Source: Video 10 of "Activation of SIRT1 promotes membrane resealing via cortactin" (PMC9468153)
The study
The authors injure the plasma membrane of cultured muscle cells with a laser and test whether resveratrol, an activator of the deacetylase SIRT1, affects membrane resealing and the actin cytoskeleton.

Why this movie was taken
It is the resveratrol-treated member of a pair with a vehicle (DMSO) control movie. A C2C12 mouse myoblast expressing actin-GFP (green, reports actin) was treated with resveratrol for 12 h (50 µM in the results text, 30 µM in the methods). Cells with an angular shape and well-formed cortical actin were chosen, and injury was aimed near the centre of a concave free edge. A 1 µm × 1 µm area was irradiated at 405 nm, 15 times over 20 s in total. Single-channel confocal view, 100× objective; the methods give one image every 5 s before and after injury, but the movie has no printed clock or scale bar. The white box is not explained; it may mark the region around the injury.

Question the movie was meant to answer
What happens to actin-GFP at and around the injured edge over time in a resveratrol-treated cell?

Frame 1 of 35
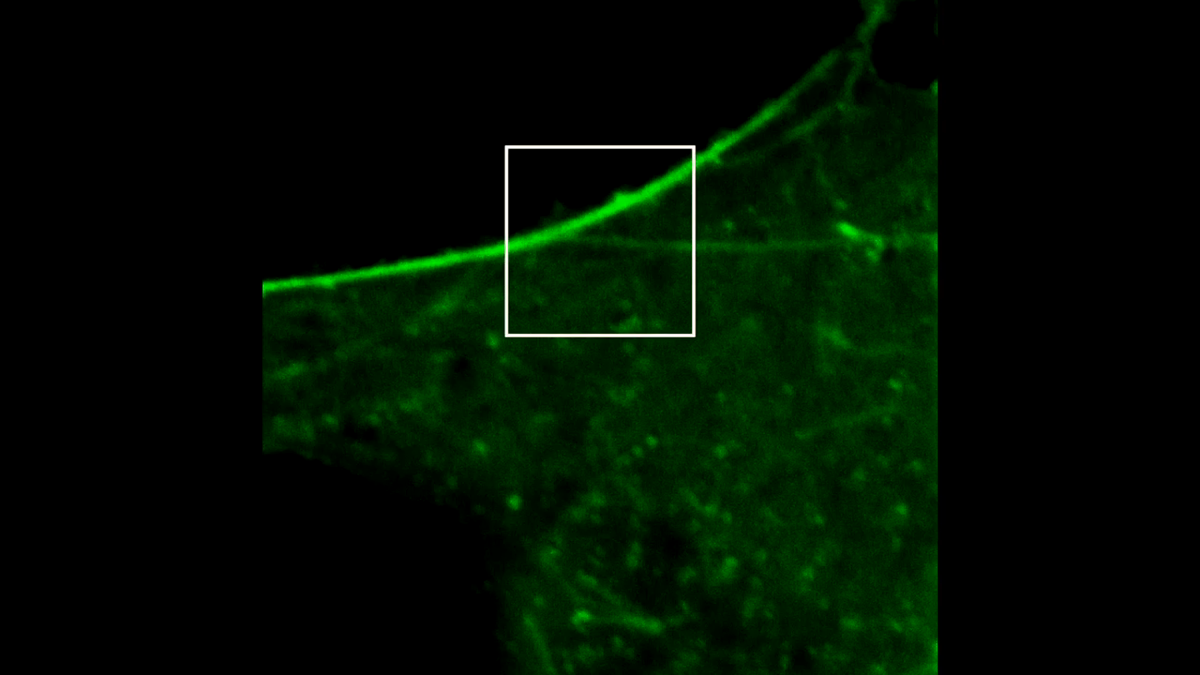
This myoblast holds its free edge under tension with a thick cortical actin cable. Actin-GFP is concentrated in one smooth, unbroken band that bows inward, the shape expected when a contractile bundle is strung between adhesions and balances the pull of the membrane and cortex; myosin II probably supplies the tension, but it is not labelled here. Toward the upper corner the band splits into finer strands near a probable anchorage. A thin fibre leaves the band within the boxed region and runs into the cell, coupling the edge to the interior. Small bumps on the outer face may be short protrusions, and the scattered puncta and short rods inside are probably actin patches and stress-fibre fragments, over a diffuse signal that includes unpolymerised actin.

The laser will challenge both membrane and cable. In other cells, calcium entering through a tear drives vesicle fusion and annexin recruitment, while cortical actin is first dismantled locally, then rebuilt around the wound. Resveratrol, through SIRT1, might alter that sequence, though it also has other targets.

The edge appears uninjured so far: the cable has no gap and no local actin accumulation. Actin-GFP reports the cytoskeleton, so resealing itself cannot be read directly.

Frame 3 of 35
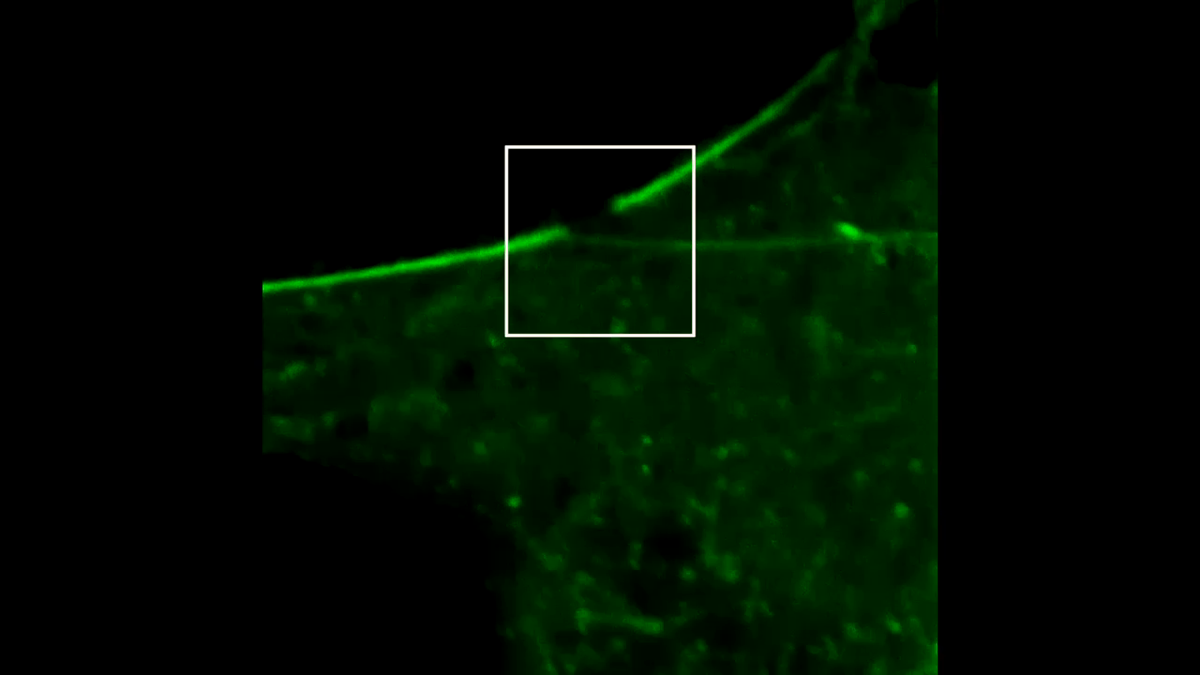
The laser has interrupted the cortical cable, leaving two blunt stumps facing each other across a gap that appears abruptly between frames 2 and 3. Heat or photodamage from the 405 nm pulses probably cut filaments, and calcium entering through torn membrane could add severing and depolymerisation, as reported in other injured cells (PMC8509258). Bleaching of actin-GFP would also darken this stretch: the gap falls below half the level of the nearby cytoplasm, too dark for filament loss alone, so the gap does not show how much of the bundle is truly severed.

The stumps lie on the cable's original path. This does not yet mean that the cable carried little tension, because other cells injured in this study look the same in their first cut frame and recoil only afterwards. The thin inner fibre survives, meeting the cable beside one stump, where it may help anchor it. The small outer bumps sat at the margins of the gap and are largely gone, bleached with the cable or withdrawn.

No actin has built up around the gap yet, so repair-related assembly is not visible, nor can resealing be judged.

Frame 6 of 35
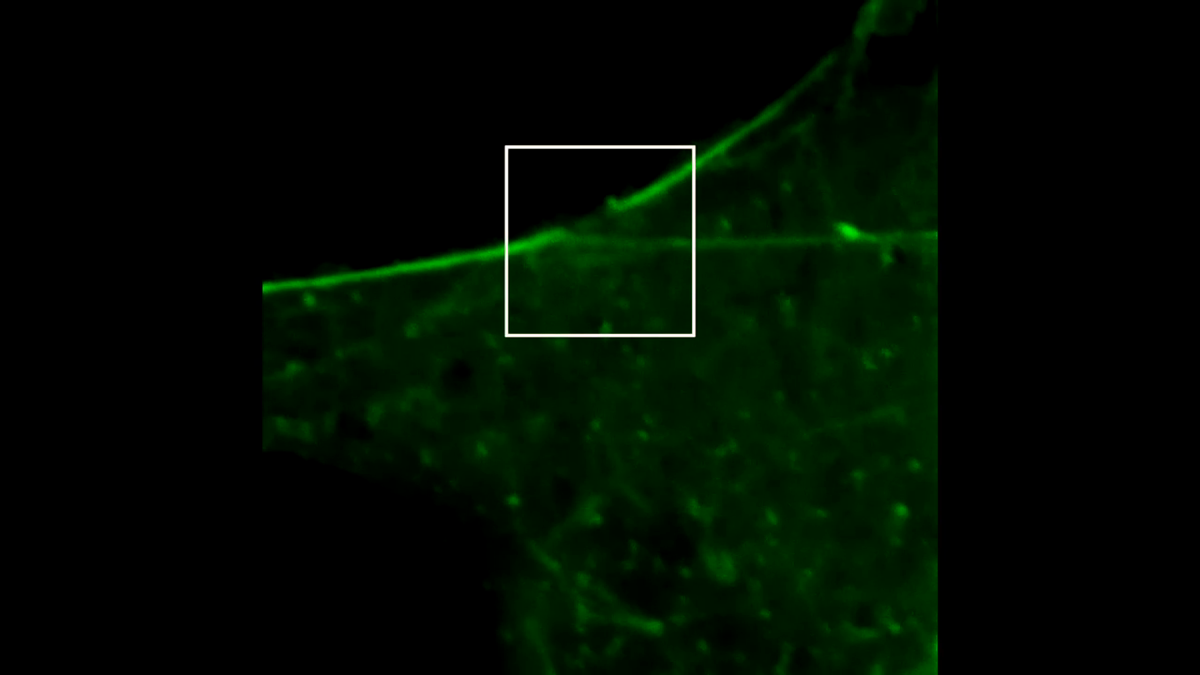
Actin is already building up at the injured edge, while the cable relaxes slightly. Actin-GFP between the stumps rises from below half the level of nearby cytoplasm to about 1.6 times it, outlining a nearly straight edge, and a faint patch beneath the inner fibre reaches about 1.4 times. Unbleached monomer diffusing in can only restore the surrounding level, so filaments are probably being assembled or gathered here, though the cable has not been rebuilt.

The stumps do not pull apart. In two other cells injured in this study the cut ends separate by the next frame and the edge caves in, so here the bundle may be only partly severed and partly bleached, little tensed, or held by side links. The cable does sink a little inward, most at the inner-fibre stump, consistent with a modest loss of line tension along the concave edge. The inner fibre loses most of its sag and brightens somewhat, perhaps because it takes up load.

The opposite stump gains a small outward hook, which may be a curling filament end or local assembly. The cable away from the wound dims nearly in step with the rest of the cell, as imaging bleaching would do. Resealing remains unreadable.

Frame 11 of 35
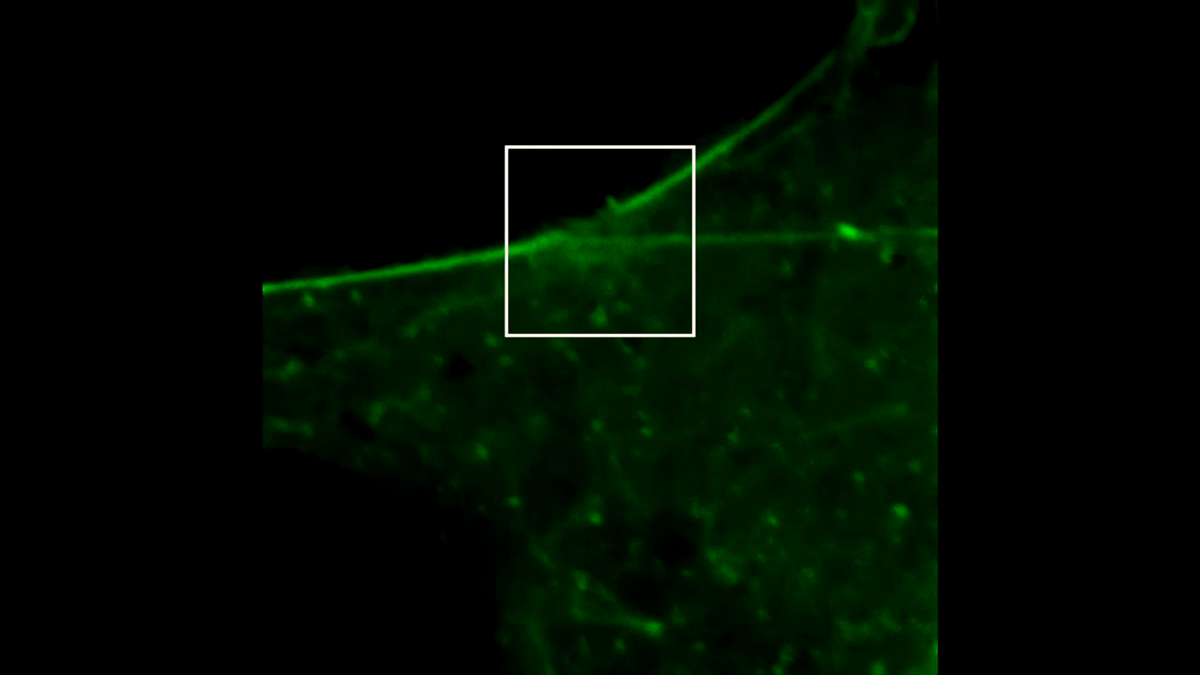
The myoblast is now building actin beneath the wound instead of splicing the cut cable. Over these five frames (about 25 s if the 5 s interval holds), actin-GFP gradually thickens into a fuzzy, streaky patch around and below the inner fibre, beside the stump it joins. The patch climbs from about 1.4 to 1.7 times the nearby cytoplasm and gains absolute signal while the rest of the cell bleaches, so net assembly or gathering of filaments continues. In other wounded cells, calcium and Rho-family GTPases drive such assembly, through formins or Arp2/3; neither is visible here.

The inner fibre is now straight and brighter within the wound region, consistent with reinforcement under load, and a few actin puncta grow clearer deeper in, possibly patches on vesicles. Between the stumps the cortex gains a slightly ragged rim, reaching about half the brightness of the cable. The stumps come no closer along the edge and the outward hook persists, so the cable remains interrupted. The cable keeps sinking inward, most at the inner-fibre stump, by roughly a tenth of the gap's original width in total, as if line tension were still relaxing. Whether resveratrol contributes needs the control.

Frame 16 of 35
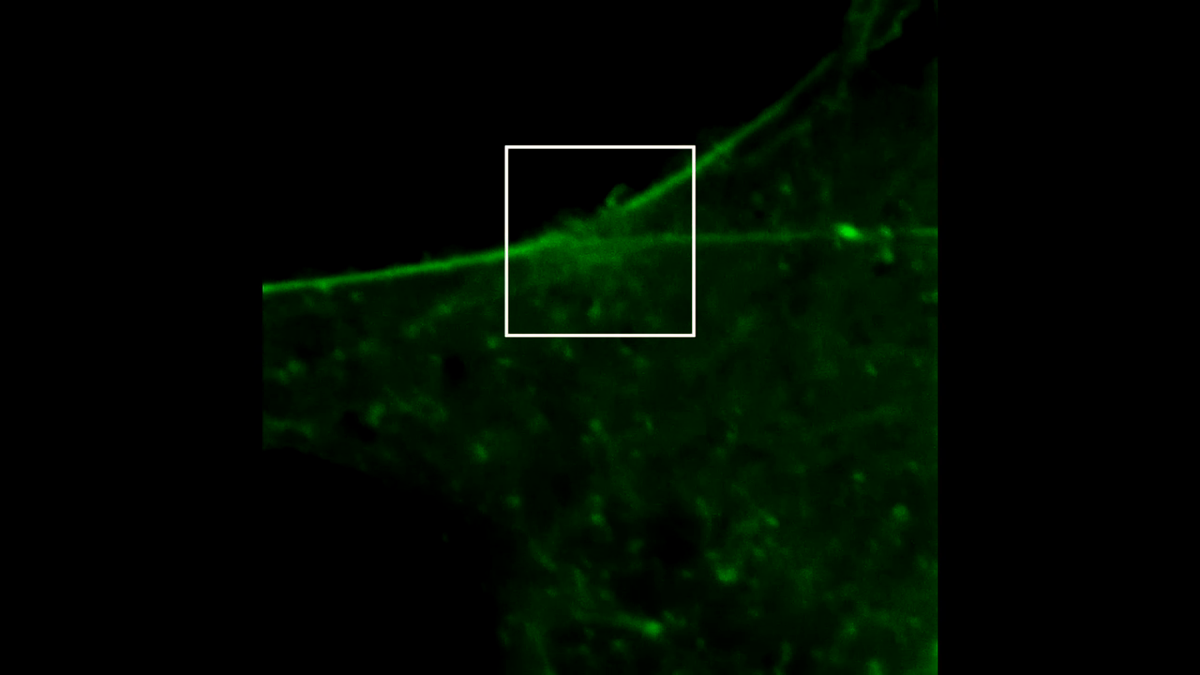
The myoblast is now extending its actin repair zone outward to the injured edge, joining the two stumps with a mesh rather than a new cable. The patch beneath the wound gains more slowly than before, reaching about 1.9 times the nearby cytoplasm, and hazy actin-GFP fills the space between the inner fibre and both stumps. The rim across the gap thickens and turns ragged, with short outward projections. This suggests branched, Arp2/3-type assembly pushing on the membrane where the taut cable no longer restrains it, though neither Arp2/3 nor membrane is labelled.

At the opposite stump the hook persists as a bright knob, while a thin, curled loop sprouts just behind it on the outer face over the last three frames. This new growth is probably a small ruffle, or a bleb gaining an actin cortex, and it suggests that the hook beside it is a site of assembly rather than only a curled filament end.

The stumps have not closed together, so contraction is not pulling the gap shut. The cable beyond the wound dims in step with the cytoplasm, mainly through bleaching, and small bumps reappear on its outer face, consistent with protrusion resuming.

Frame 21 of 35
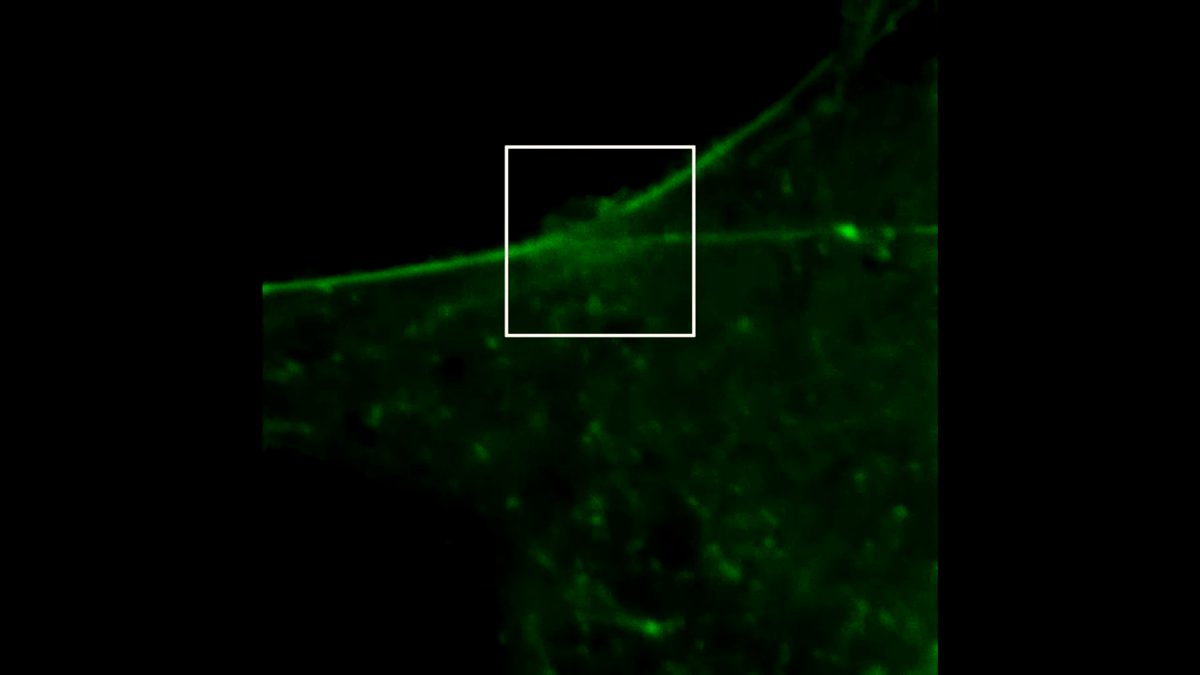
The myoblast is now pushing a thin, ruffling actin sheet out through the break in its cable. The ragged rim between the stumps spreads, mostly over frames 17 to 19, into a faint veil with a brighter, uneven margin that bulges beyond the cable's former path, then changes shape with little further advance. The hook shortens and folds down beside its stump, merging with the veil's edge. Such quick remodelling favours a ruffle for the hook. The veil is probably branched, Arp2/3-driven actin, released where the taut bundle is missing; a membrane bleb gaining an actin cortex could look similar at its rounded stage.

Beneath it, the actin patch holds roughly steady and looks more diffuse, so assembly and loss are probably near balance there. The stumps stay apart, with no dense bundle linking them: the edge is covered by actin, but its contractile cable is not restored. Whether the membrane has sealed still cannot be read.

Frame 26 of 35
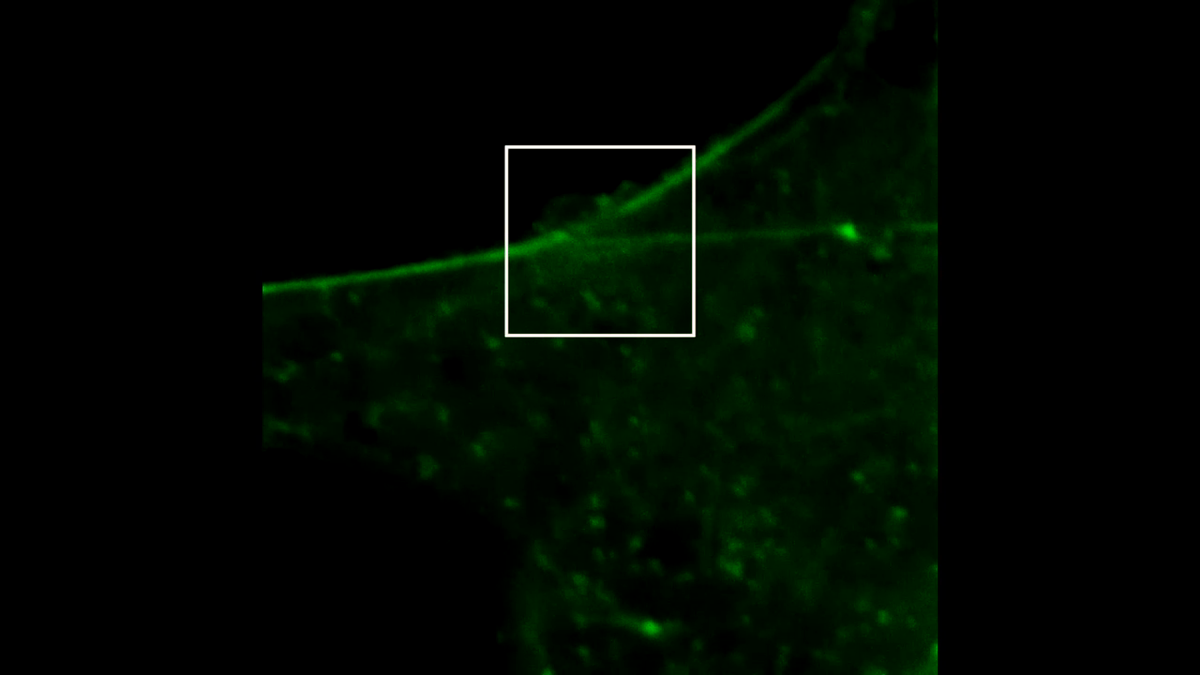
The myoblast is keeping its actin patch beneath the wound almost in balance while its bulge goes on swelling and actin concentrates at one stump. The patch looks fainter, but nearby cytoplasm bleaches almost as fast; relative to it the patch falls only from about 1.9 to 1.8 times, so any net disassembly is slight and the balance of assembly and loss I proposed still roughly holds. The adjoining stump holds its absolute brightness while the cable behind it dims, ending in a sharper, knob-like tip, so filaments are probably being added or packed together there.

The veil swells throughout and laps outward over the inner-fibre stump before drawing back from it in the last frame. Its dim interior inside a faint, rounded actin margin resembles a bleb with a thin actin cortex. Its slow growth, over about 50 s so far, fits poorly with blebs in other cells, which usually finish expanding within 10 to 30 s (PMC4632591); a ruffle seen partly out of focus remains plausible. Beside the other stump, a second small protrusion begins to lift along the cable's outer face.

In the gap, short strands are becoming distinct from the haze but form no dense cable, and the stumps keep their distance. Whether the membrane has sealed cannot be read from this reporter.

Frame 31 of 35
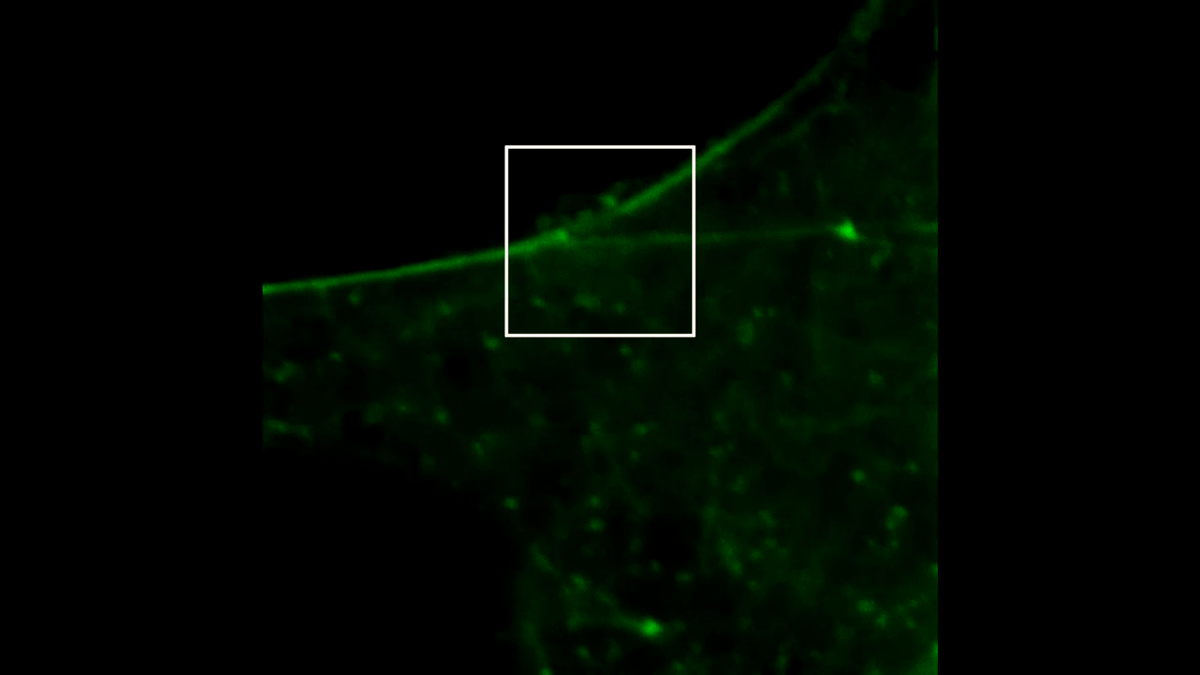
The myoblast is now holding its bulge near full size while actin gathers into knobs beneath and beside it, and the patch slowly disperses. The faint veil reaches its greatest extent around frames 28 to 29 and is only slightly smaller at frame 31, so retraction has barely begun. Within its outline, actin condenses into a row of knobs close to the cable's former path, as if the base of the protrusion were being crosslinked or folded. The second protrusion, along the outer face of the opposite stump, keeps growing around a dim interior.

In the gap, hazy actin-GFP is resolving into an oblique strand running from one stump toward the other. At its weakest it is a little over half as bright as the bleached cable, so it is a partial link, and the stumps have not drawn together. The tip of the stump at the inner fibre becomes a compact bright knob and gains on the fading cable behind it, probably as a node where filaments are crosslinked or anchored.

Relative to the bleaching cytoplasm the patch now slips to about 1.7 times, a modest loss. The inner fibre keeps its contrast, suggesting its bundled filaments are more stable than the repair mesh.

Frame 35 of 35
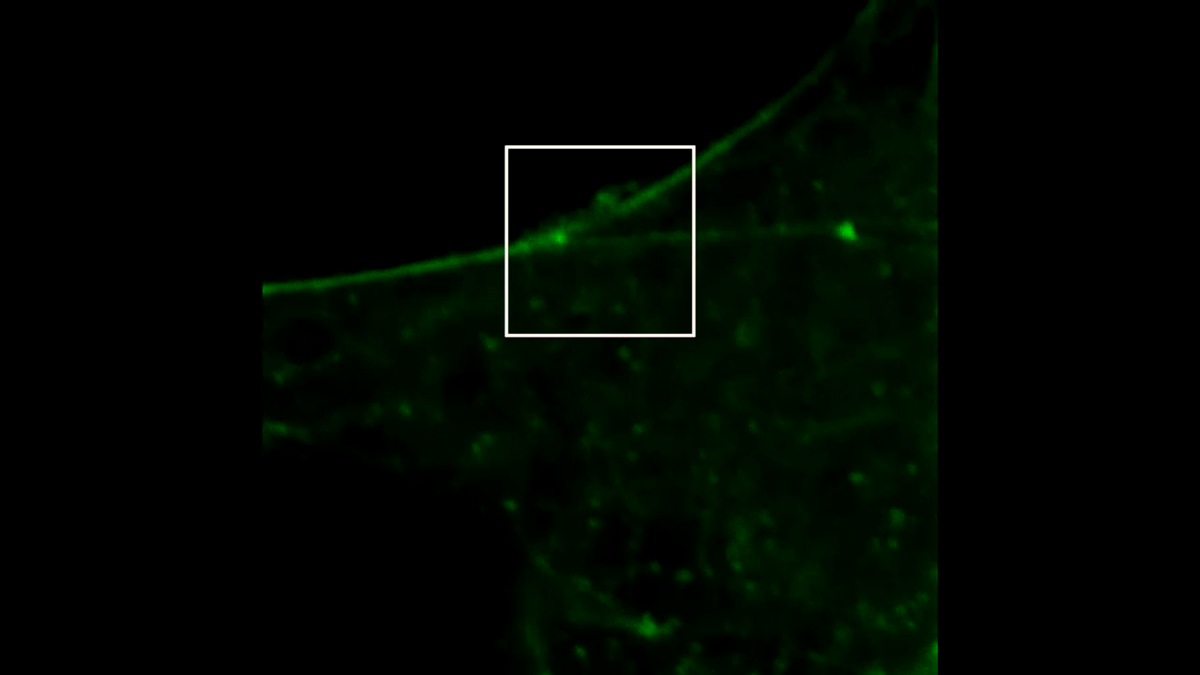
The myoblast is now collapsing its main bulge back onto the edge, leaving an actin bridge where the cable was cut. The rounded veil shrinks to about half its area between frames 31 and 34, roughly 15 s, and the knobs beside the inner-fibre stump flatten against the cortex by frame 35. Blebs in other cells usually expand in 10 to 30 s and retract over one to two minutes (PMC4632591); this bulge grew slowly and collapsed fast, which favours a folding ruffle, though myosin II-driven bleb retraction is not excluded. At the opposite stump, the knob and its loop persist as a small curled protrusion.

The node at the inner-fibre stump becomes rounder and brightens outright while the rest of the cell bleaches, so actin is concentrating there. In injured HeLa cells, knobs and loops of septin and F-actin mark repair domains (PMC11387490), but whether these are related is a guess. The patch falls faster than the cytoplasm, to about 1.3 times its level, so it is truly dispersing; the inner fibre dims nearly in step with the cell and keeps its contrast.

The bridge is over half as bright as the remaining cable and the stumps stay apart: the edge regains an actin cortex, but not its dense cable. Membrane sealing and resveratrol's contribution remain unresolved in this movie.

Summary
The myoblast holds its concave edge with a dense cortical actin cable, joined by a thin inner fibre. Times below count from the first cut frame and assume 5 s per image; the 20 s irradiation makes them approximate. At frame 3 the cable is interrupted, leaving two stumps that do not pull apart afterwards; the cable only sinks slightly inward, so the cut was partial, tension was low, or side links carry load. By about 15 s (frame 6) actin-GFP in the gap and beneath it already exceeds the nearby cytoplasm, pointing to local assembly or gathering of filaments. The patch around the inner fibre reaches about 1.7 times the cytoplasm by 40 s (frame 11) and about 2 times by 75 to 85 s (frames 18 to 20). From about 55 s a thin bulge, ruffle or bleb, grows through the break; it is largest near 125 s and collapses between about 140 and 155 s (frames 31 to 34). The patch declines slowly after 90 s and clearly only in the last frames. By 160 s (frame 35) a bright node, a small curled protrusion and a bridge a little over half as bright as the cable remain. The dense cable has not re-formed.

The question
In this resveratrol-treated cell, actin-GFP is lost abruptly from the injured edge (frame 3), then accumulates beneath and across it (frames 6 to 20), most strongly beside the stump joined to the inner fibre. The patch is transient, but much of its apparent fading is bleaching: cable and cytoplasm both lose about 60% of their signal after the cut. The edge keeps a partial actin bridge and a node that brightens to the end. A companion movie of a cell injured the same way, probably the vehicle control although its treatment is not labelled, shows the contrast: its gap refills to only about a third of the cable's brightness, it builds no comparable patch and it sends out no bulge. One cell each cannot establish that resveratrol caused the difference, and a dye-entry or membrane reporter is needed to show resealing.

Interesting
1. The inner fibre sags slightly before injury but is straight by about frames 6 to 8, as the cable sinks inward, and it then swings toward the cable. Tension may be rerouted into the fibre. Confidence is high for the straightening, low for the cause. Cutting the fibre after the cable, or imaging myosin II, would test this.

2. The stumps barely recoil here, whereas in two other injured cells of the study the cut ends spring apart and the edge caves in. Severing may be incomplete here, or side links stronger. Confidence is high for the difference, low for the cause. Phalloidin staining just after injury would tell a bleached bundle from a cut one.

3. The bulge emerges where the cable is missing, grows over roughly 70 s and collapses in about 15 s, whereas blebs in other cells usually expand quickly and retract slowly (PMC4632591). That favours a ruffle, but its dim interior looks bleb-like. Confidence in the bulge is high; in its identity, low. A membrane marker, faster z-stacks and blebbistatin or CK-666 would separate them.

